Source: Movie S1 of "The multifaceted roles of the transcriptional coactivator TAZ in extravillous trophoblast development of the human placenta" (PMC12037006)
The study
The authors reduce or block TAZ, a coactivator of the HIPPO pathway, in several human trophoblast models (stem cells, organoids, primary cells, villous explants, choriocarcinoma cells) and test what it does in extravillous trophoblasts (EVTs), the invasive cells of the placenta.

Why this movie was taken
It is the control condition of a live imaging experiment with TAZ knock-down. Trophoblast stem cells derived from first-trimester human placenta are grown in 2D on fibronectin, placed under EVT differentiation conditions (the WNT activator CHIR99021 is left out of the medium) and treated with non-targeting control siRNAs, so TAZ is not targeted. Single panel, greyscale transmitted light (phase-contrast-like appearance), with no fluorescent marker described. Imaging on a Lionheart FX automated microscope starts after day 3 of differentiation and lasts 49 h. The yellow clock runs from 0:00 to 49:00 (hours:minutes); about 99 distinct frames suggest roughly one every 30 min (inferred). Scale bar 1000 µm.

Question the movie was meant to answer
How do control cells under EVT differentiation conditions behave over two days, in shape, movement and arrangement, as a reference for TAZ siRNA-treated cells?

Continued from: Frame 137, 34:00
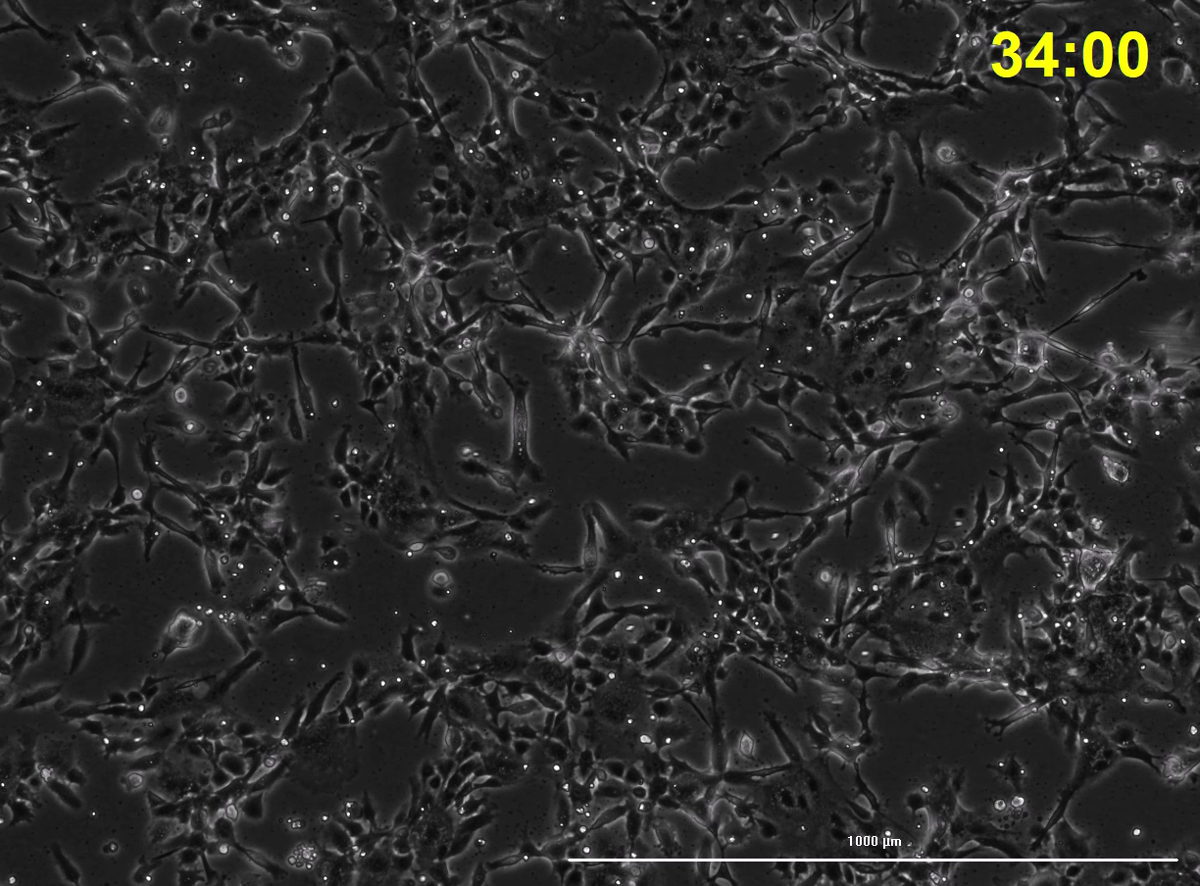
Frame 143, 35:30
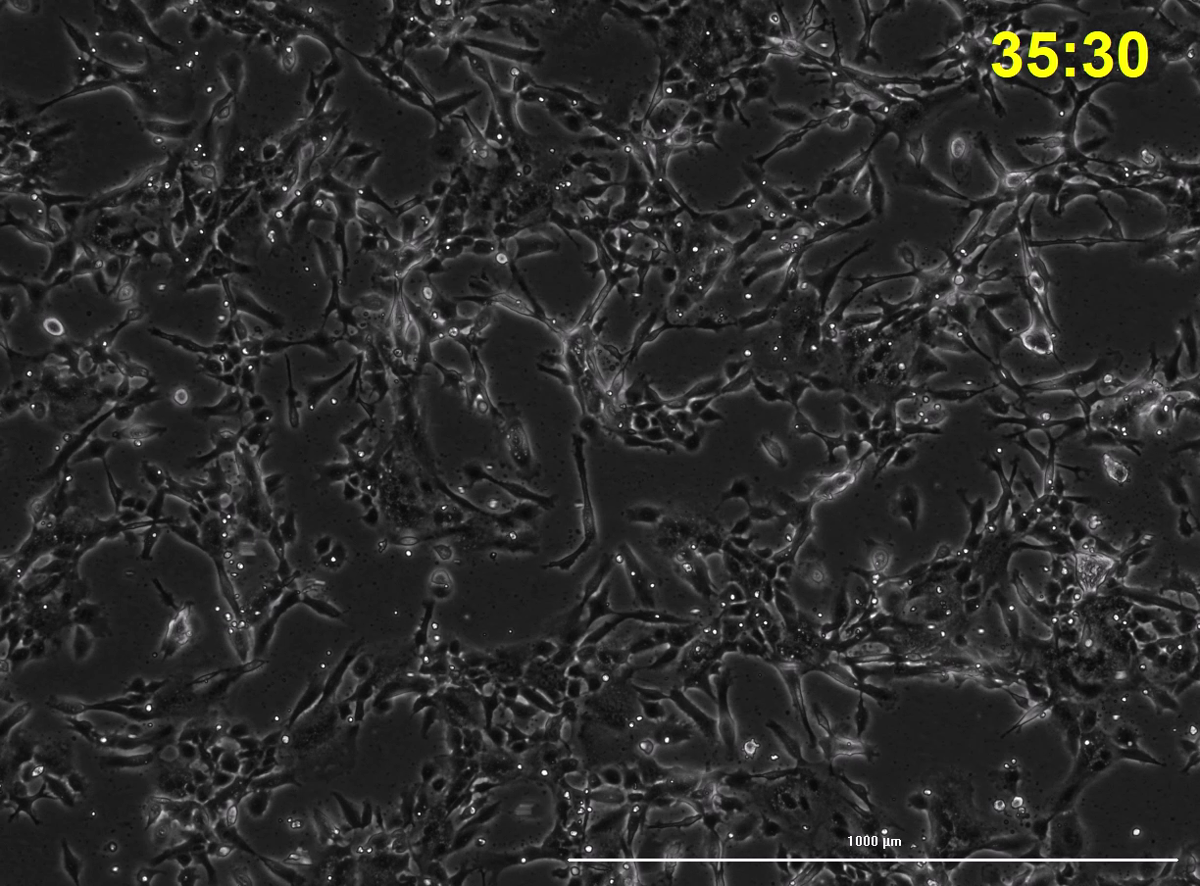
The trophoblasts now show both halves of the migration cycle: they stretch until they link to new partners, then let go of old ones. On the right, the cell that was reaching into bare space meets a strand above it by 34:30 while its thin tail still points back to the compact node. By 35:00 the tail has pulled in by roughly 120 µm and the cell hangs from the strand, which it appears to join by 35:30. Slow advance followed by abrupt rear release fits adhesions failing under actomyosin tension. The node also loses side arms and becomes the teardrop end of a strand descending from the upper group, so tension probably redistributes as links break.

In the central gap, the two cells that met at 34:00 pass each other and part. The one from the upper group carries on toward the lower group, about 80 µm in an hour and a half. The other, now long and slender, extends upward past it, its tip advancing about 110 µm until it seems to meet the upper group, while its narrow rear stays low in the gap. Contact did not visibly stop or turn either cell, so each keeps its own polarity, and their opposite headings show that direction still varies.

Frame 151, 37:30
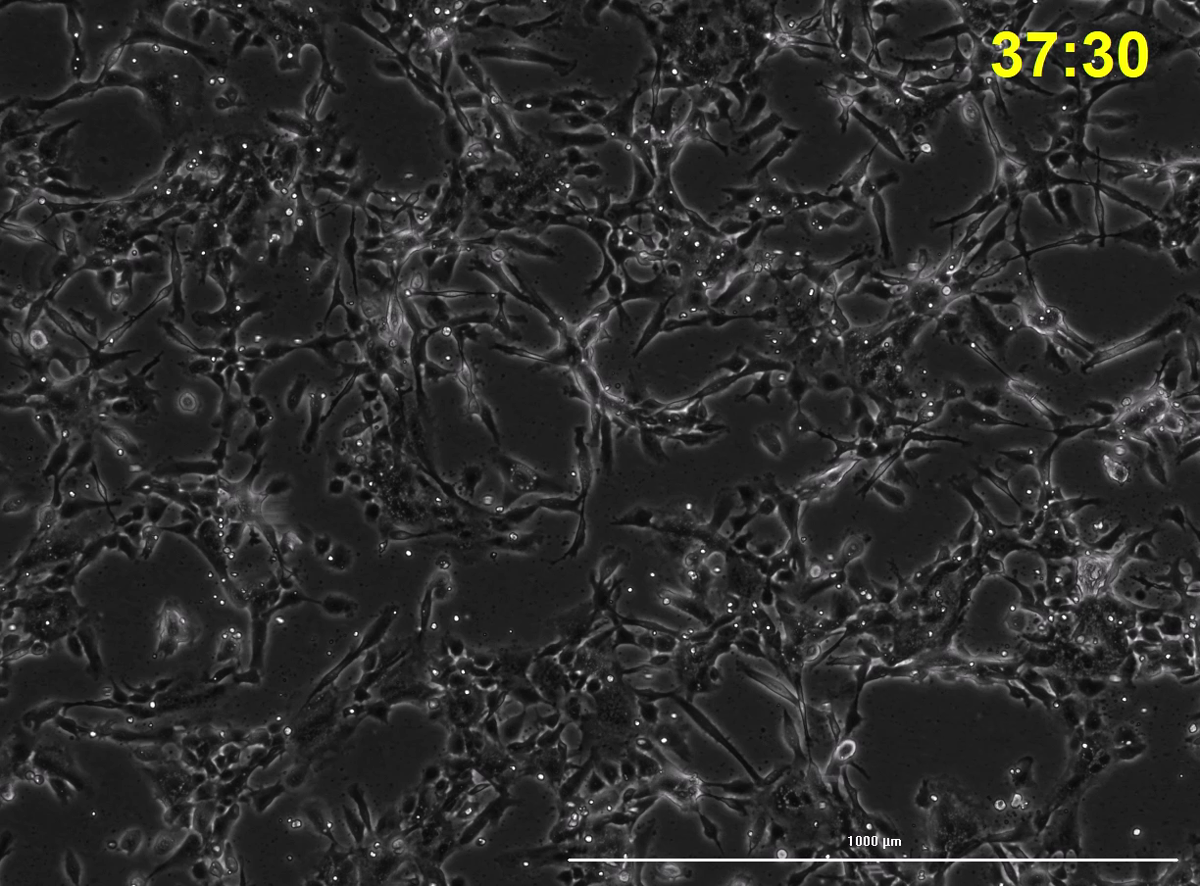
The trophoblasts replace a short-lived pulling structure with spread, crawling cells, which re-route the network on the right. The teardrop at the end of the descending strand draws back by about 25 µm by 36:00. It then opens into several tapered cells, and one process extends steadily down toward the strand below. Meanwhile, a long cell of that lower strand has lost its old left attachment by 37:00. By 37:30 the two tips seem to meet, nearly enclosing the bare space. Cells probably relax their cortical tension, re-spread on fibronectin and form new contacts when protrusions collide; retained cell-cell adhesion would make these stick.

On the left, a new star-shaped node gathers from 37:00, so contraction continues elsewhere. In the central gap, the cell that left the upper group reaches the lower one by about 36:30, completing a crossing at roughly 60 µm an hour. The slender cell loses its brief contact with the upper group by 36:30, lies apart at 37:00, then meets cells from its left and comes close to the upper group again by 37:30. Its contacts are therefore made and lost within an hour or so. There is still no shared direction.

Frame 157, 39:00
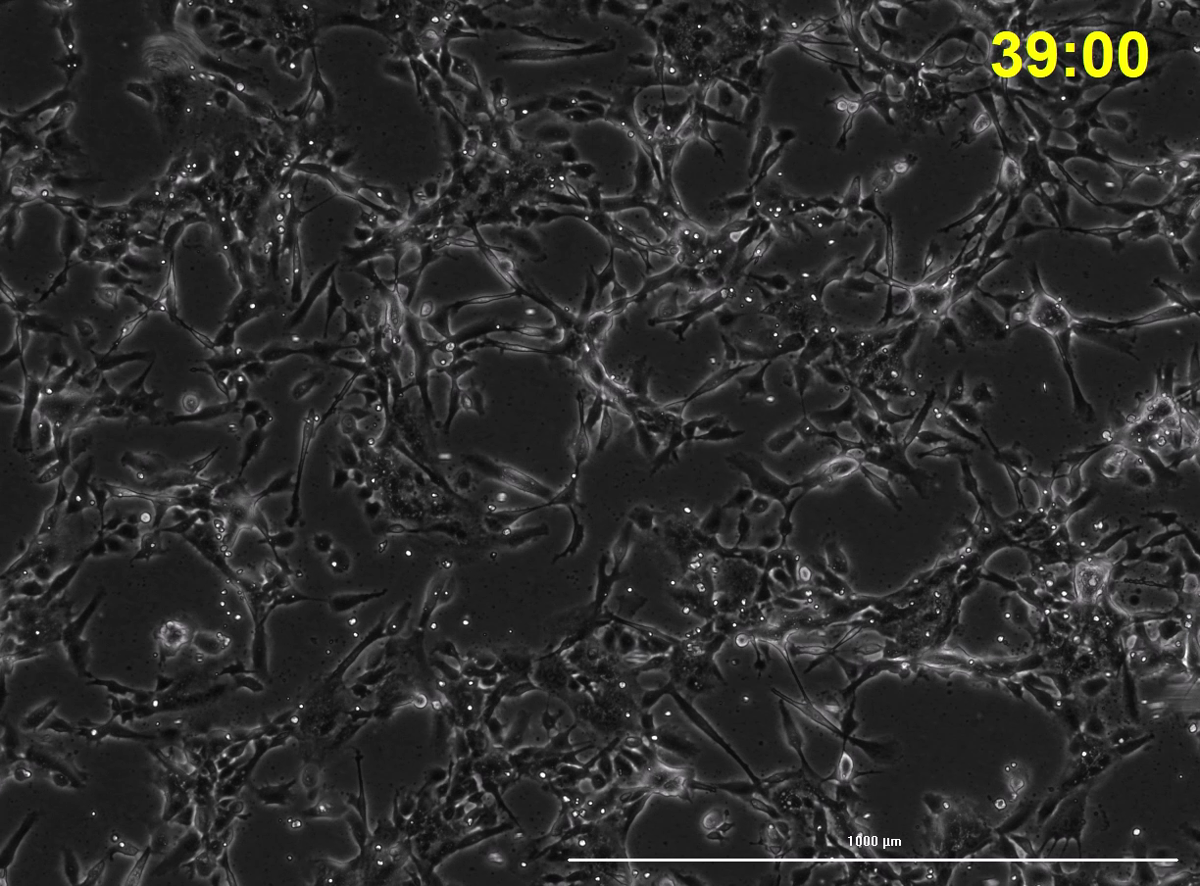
The trophoblasts make one of their new links hold while an older one nearby fails, so the network on the right is re-routed again. The tips that seemed to meet at 37:30 are joined by 38:00 and form a continuous strand through 39:00. This supports adhesion on contact rather than a passing touch. The node beside it draws into a compact star, and one arm lengthens into bare space, reaching about 170 µm from the node by 39:00, so contraction and protrusion operate in the same group of cells.

Below it, the link crossing to the lower group thins to a fine, roughly 180 µm thread at 38:00 and is gone by 38:30. Two bare spaces merge, leaving a smooth, inward-curving border. Slow stretching followed by rapid loss suggests adhesions yielding under actomyosin tension, although one end could simply have let go and retracted.

In the central gap, the slender cell still has no clear link below. The irregular body at lower left rounds up by 38:30, possibly losing grip or dying. Migration has no shared direction.

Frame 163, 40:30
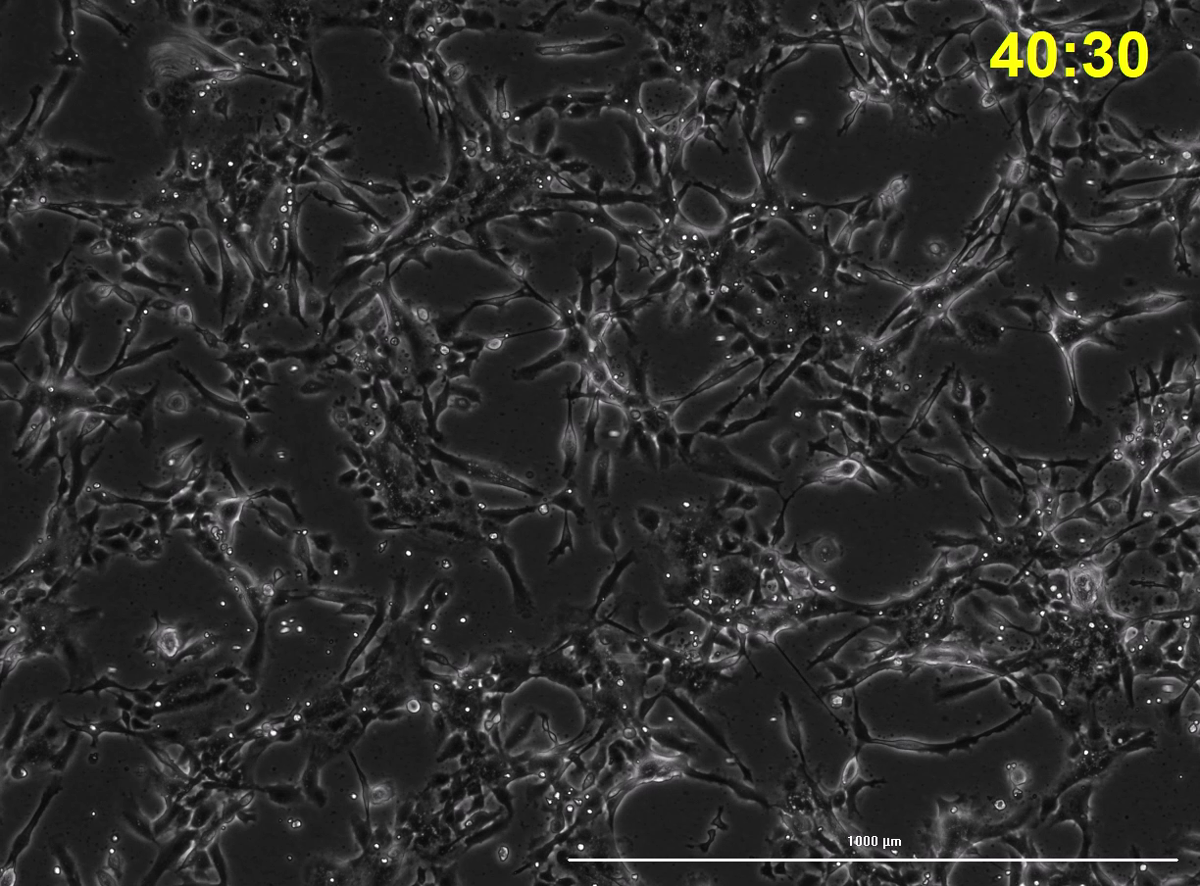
The trophoblasts convert compact clusters into radiating spindles while single cells bridge bare fibronectin again. Near the right edge, a bright, clumped group opens from 39:30, and by 40:00 its cells fan outward as tapered spindles, probably re-spreading on the matrix as their shared contacts loosen. At lower right, a cell or short chain sends a process across bare space. It lengthens sharply between 39:30 and 40:30 until it spans about 280 µm and its ruffled tip nearly reaches the opposite border. This fits actin-driven protrusion, although a link there is not yet clear.

The star node above them loses its broad upper-left link and keeps only a short stub and a fine thread on that side by 40:00. So the network's joins remain temporary. Its long lower arm advances only slightly, suggesting that strong anchorage at the node limits migration.

The node at far left, already present at 39:00, gains more radiating cells. The rounded body at lower left becomes angular again, which weakens my suggestion that it was dying. Migration still has no shared direction.

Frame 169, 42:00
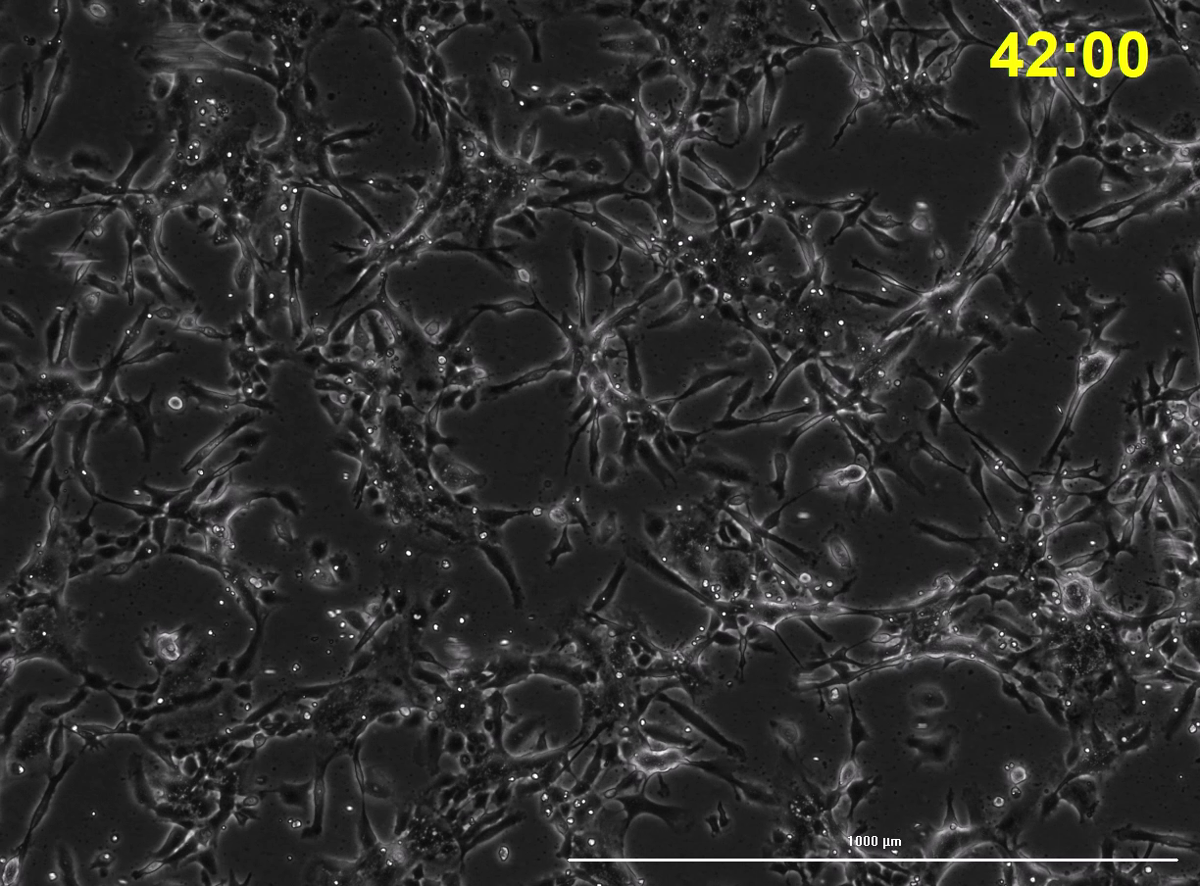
The trophoblasts move a whole contractile node to a new anchorage, while a cell that bridged bare fibronectin lets go at both ends. On the right, the star node's long right-hand arm has released its far end by 41:00 and spreads into a broad-lobed trailing cell above it. By 41:30 the node sits about 80 µm lower, still tied on the left by a fine thread that has failed by about 42:00. Its lower arm swings and extends until the tip almost reaches the group below at 42:00. Losing opposing anchors probably left actomyosin tension unbalanced, so the node slid toward the arm that still gripped. My suggestion that anchorage was holding this arm back therefore gains support.

At lower right, the long process does reach the far border. By 41:00 the cell's left end has let go, and a straight thread roughly 140 µm long joins its body to the opposite side. That thread is gone by 41:30, leaving a short, three-armed cell alone in the gap. A second spindle that hung from the border above also comes free by 42:00 and lies rounded and flat beside it. Release of front as well as rear suggests that new adhesions there were weak. The cells above form a smooth, taut arch. Movement still has no shared direction.

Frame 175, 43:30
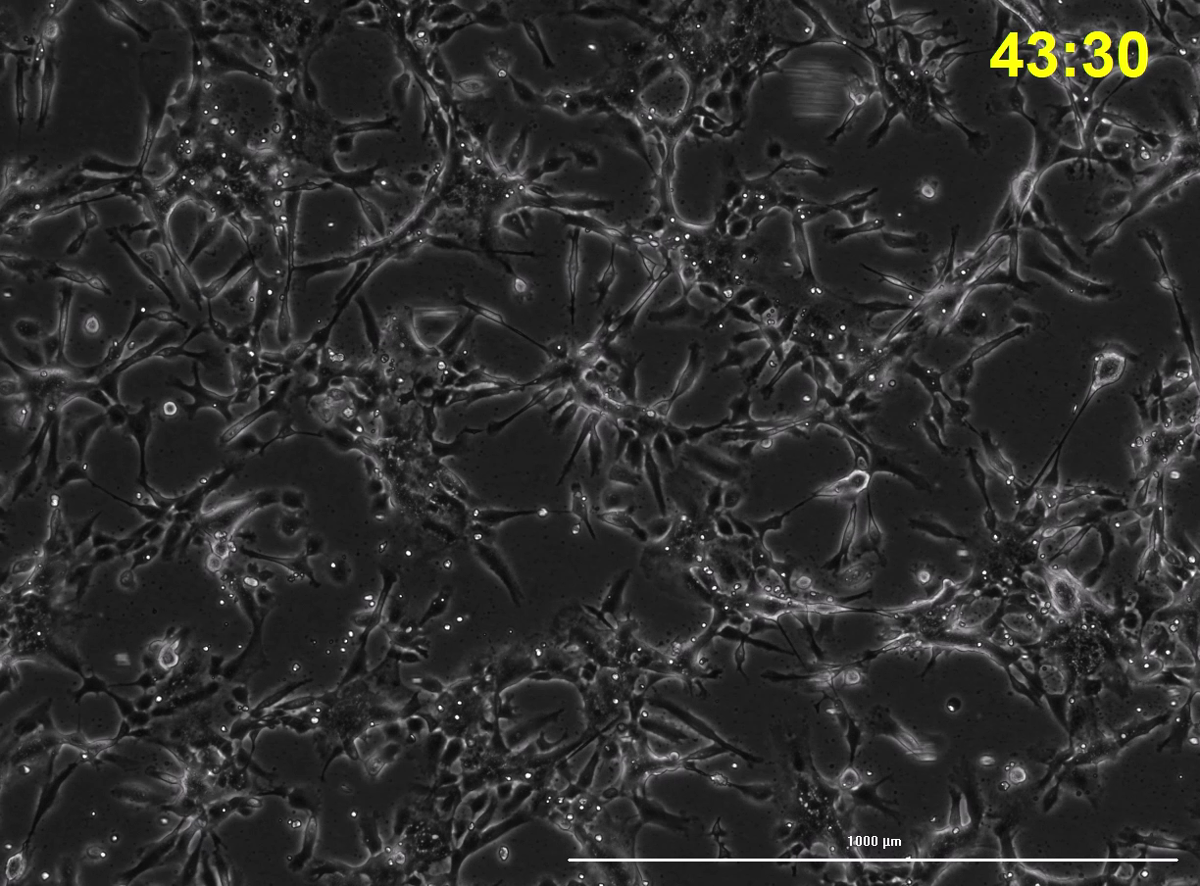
The trophoblasts turn a multi-armed contractile node into a rounded body on a long tether. On the right, the node's lobed trailing cell crawls off upward; the link between them thins to a thread at 43:00 and is broken by 43:30, when the body becomes compact and bright-edged. Its lower arm reaches the group below and thins to roughly 250 µm long. The body does not slide toward that new anchor, which weakens my suggestion that unbalanced tension would carry it there. Small adhesions at its upper side may hold it, or the arm may be lengthening by protrusion faster than it pulls.

Nearby, another bright-edged node sends two or three processes down into bare space, lengthening to about 130 µm by 43:00, mostly within an hour. At far lower left, a clumped group opens into radiating spindles.

The cells freed beneath the arch are alive and motile. One draws into a short spindle by 42:30, spreads into a broad-fronted shape at 43:00, and by 43:30 is stretched toward the left border with a smeared, loosely held rear. Its repeated re-spreading argues against death and against mitotic rounding. Movement remains undirected.

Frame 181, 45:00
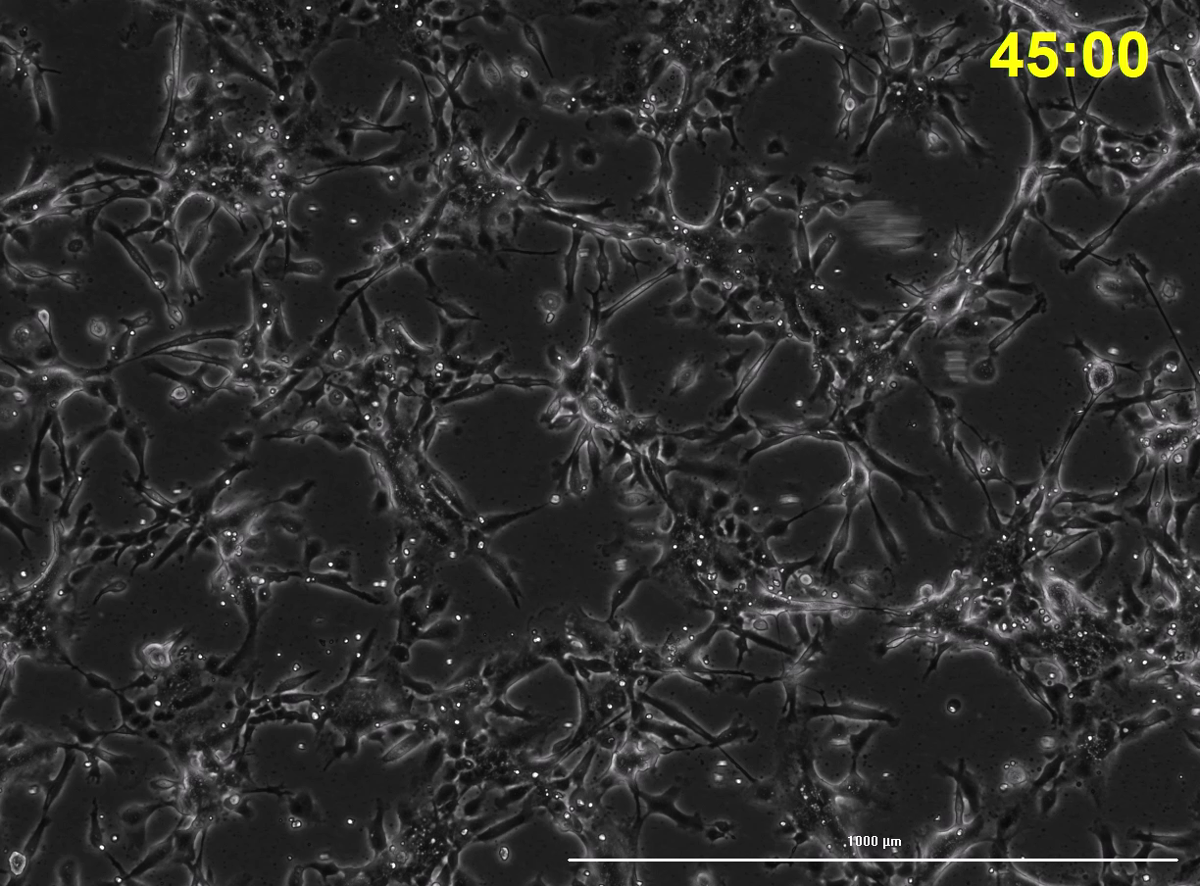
The trophoblasts re-spread from two rounded nodes, so contraction is again followed by anchoring and protrusion. On the right, the tethered body barely moves. From 44:00 it puts out short arms on its upper side, which become clear, tapered processes by 44:30. This supports my suggestion that adhesions there resist the tether's pull, though these grips may be newly formed on fibronectin. The tether's lower part thickens, perhaps as cells from the group below crawl along it.

The neighbouring bright-edged node sends one arm out to nearly 200 µm by 44:00. Its bright rim fades mainly between 44:30 and 45:00, leaving a fan of flatter spindles. Relaxing cortical tension with actin-driven spreading would produce this.

At lower right, the cell that had come free beneath the arch reaches the left border by 44:00, more than 100 µm from where it lay at 41:30. A long spindle, probably the same cell, lies against that border from 44:30, so release was followed by crawling and re-attachment.

Elsewhere contraction prevails: the central star node tightens and many of its lower spindles shorten or detach from it. Phases stay unsynchronised between groups, and migration still has no shared direction.

